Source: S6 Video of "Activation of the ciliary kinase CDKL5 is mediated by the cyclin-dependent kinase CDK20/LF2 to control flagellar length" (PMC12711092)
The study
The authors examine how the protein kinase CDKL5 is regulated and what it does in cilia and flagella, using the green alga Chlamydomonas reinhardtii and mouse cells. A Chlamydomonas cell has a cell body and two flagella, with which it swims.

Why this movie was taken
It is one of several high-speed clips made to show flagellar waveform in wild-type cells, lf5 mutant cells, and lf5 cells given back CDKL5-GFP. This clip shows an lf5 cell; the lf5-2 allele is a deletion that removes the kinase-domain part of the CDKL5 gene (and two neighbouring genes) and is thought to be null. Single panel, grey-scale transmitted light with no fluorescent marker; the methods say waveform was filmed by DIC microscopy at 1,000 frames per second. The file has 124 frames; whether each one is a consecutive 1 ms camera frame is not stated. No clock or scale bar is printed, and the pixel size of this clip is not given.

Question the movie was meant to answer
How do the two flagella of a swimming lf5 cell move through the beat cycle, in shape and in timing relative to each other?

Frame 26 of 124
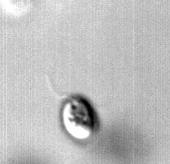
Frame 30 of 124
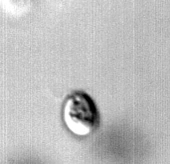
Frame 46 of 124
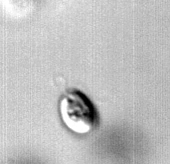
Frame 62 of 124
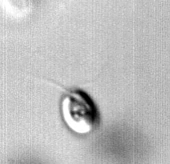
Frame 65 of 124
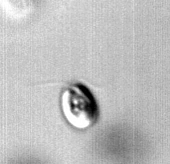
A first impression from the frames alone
One flagellum beats twice for each beat of the other, with paired power strokes about every 35 frames. Seen: paired power strokes fall near frames 22-30, 59-65 and 96-102. Between them the same flagellum strokes alone, near 42, 81 and 118 (and near 3 at the start). Its recovery bends appear near 67, 85, 104 and 122, about 18 frames apart, whereas the other flagellum's appear near 76 and 115. Known: wild-type cells usually pair their strokes, with brief slips in which one flagellum gains a beat. Inference: a lone extra beat in every cycle looks more like two-to-one phase locking, or two very different natural rates that happen to be close to this ratio, than like isolated slips. The background does not predict a whole-number ratio. About three slow cycles in one cell cannot separate locking from coincidence, and the allele also removes two neighbouring genes.

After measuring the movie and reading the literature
One flagellum beats twice per partner beat
In 1 of the 4 filmed lf5 cells (alga lacking the kinase CDKL5), the right flagellum made 7 strokes against 3 full strokes of the left, so paired strokes that push the cell forward alternated with lone strokes that swing it round; the clip is too short to tell true locking from two different beat rates.

The test that would separate locking from coincidence, a long record of one cell, cannot be run: the clip holds about three slow cycles. What follows is a count, not a mechanism.

A wild-type Chlamydomonas swims a breaststroke, both flagella pulling back together. In this lf5 cell the right flagellum makes seven strokes and the left three full ones. Right strokes pass a fixed angle at frames 4, 23, 41, 63, 82, 101 and 119, about 19 apart; left strokes at 30, 65 and 97. Lone and paired right strokes alternate without exception. During lone strokes the left is visibly recovering, so no stroke was missed. The body agrees: it lunges at 27, 62 and 99 with the pairs, and barely moves at 6, 43, 80 and 118, while yaw minima fall at 37, 74 and 111. The observation is confirmed, though the fast interval is nearer 19 than 18 frames.

Locking is undecided. The left stroke falls 7 frames after the paired right stroke, then 2 after, then 4 before it; over many angles the medians are +10, +5 and -1. This favours drift, but readings are few and their ranges overlap. By launch time the shift is only about two frames, which suits locking. An automatic recurrence test failed to beat its null in all four series.

The near-2:1 ratio appears in 1 of 4 lf5 movies. S5 is near 3:2, S7 gains one beat, and S8 is about 1:1 while both flagella can be followed. Wild type and rescue are 1:1, 0 of 2 with an extra beat. I infer weakly coupled flagella with widely split rates; the cause is untested, and two other genes are deleted too.

The paper reports lf5 asynchrony in about half of beats and plots it per cell, with several lf5 cells fully synchronous. Fig 2D and S3 Fig give one frequency per cell, counted from body movement. None gives a rate for each flagellum. Here the large body pulses recur at about 28 Hz while one flagellum beats at about 52 Hz, if frames are 1 ms apart. Whether that affects the paper's counts is speculation from one cell, and small pulses do mark the lone strokes.

The nearest known result is the wild-type slip, where one flagellum briefly runs faster. What remains new is one cell sustaining close to twice the partner's rate, which I did not find in print.

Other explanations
1. True 2:1 locking, about 20%. For: strict alternation (7 of 7 right strokes), yaw extremes every 37 frames, launch timing almost constant. Each lone stroke swings the body by tens of degrees, a possible feedback route (inference). Against: stroke-crossing drift, itself noisy; 0 of 3 other lf5 cells near 2:1.

2. A run of wild-type-style phase slips in a 1:1 pair, about 12%. For: in wild-type slips one flagellum runs faster with a smaller waveform. Against: an extra beat in every one of about three cycles with no 1:1 cycle between; ratio 1.75-1.93, not about 4/3; no slip in S3 or S4.

3. Artefact (missed left stroke, skipped frames, swapped flagella), about 3%. Against: left recovery is visible through frames 40-54 and 79-90 while the right strokes alone; body pulses agree.

4. Unequal flagellar length sets the two rates: compatible with the best explanation. The left looks longer on some frames, but the right leaves focus; not measured.

5. The two other deleted genes are responsible: not testable here. S2 Data confirms both are deleted. CDKL5-GFP almost fully rescues synchrony but only slightly rescues beat frequency, so for beat rate this rival stays open.

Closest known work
Nearest: PMC3973360 (opened; Wan, Leptos and Goldstein 2014). Same: in wild-type slips the trans flagellum beats faster with attenuated waveform for whole beats; isolated cis and trans flagella differ (57 and 81 Hz in one cell, ratio about 1.4); slips and longer drifts are described. Differs: slips are transient and no sustained near-2:1 was found in the passages read.

PMC7616080 (opened): ptx1 and wild-type slips; faster attenuated mode about 4/3 of the in-phase rate. Differs: antiphase flagella share one frequency.

PMC13505981 (opened): cyb5d1(D58G) cuts coordinated beating to 47%, with 30% slip and 25% antiphase. Differs: states, not frequency ratios, in passages read.

PMC11098555 (opened): model assumes 45 and 65 Hz intrinsic rates; 1:1 entrainment by flow.

PMC7017343 (opened): Polytoma uvella, two slightly unequal flagella with different frequencies, largely asynchronous; another species.

Six search results sets on slips, locking and 2:1 beating gave no direct hit. The work of Geyer et al. on body rocking was seen only as a citation.

Left as new: one lf5 cell in which one flagellum makes close to two beats per partner beat for about three slow cycles.

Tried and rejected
First body segmentation merged the cell with a shadow before frame 67; redone. Ridge-recurrence autocorrelation did not beat its shuffled null in any of four series. Multi-angle timing gave drift in the medians but few usable readings and overlapping ranges. Lab-frame kymographs showed 1:1 beating in S3 and S4; S5 was too cluttered, so S5, S7 and S8 were counted by eye. Flagellar length abandoned because of focus. Missed-stroke artefact rejected by viewing all frames. 'Fast flagellum at wild-type rate' narrowed: 52 Hz matches 21gr in Fig 2D but is above S3 (about 22 frames, 45 Hz) and g1 (about 48 Hz). Checks were code errors. S1 and S2 videos not opened (five-movie limit).

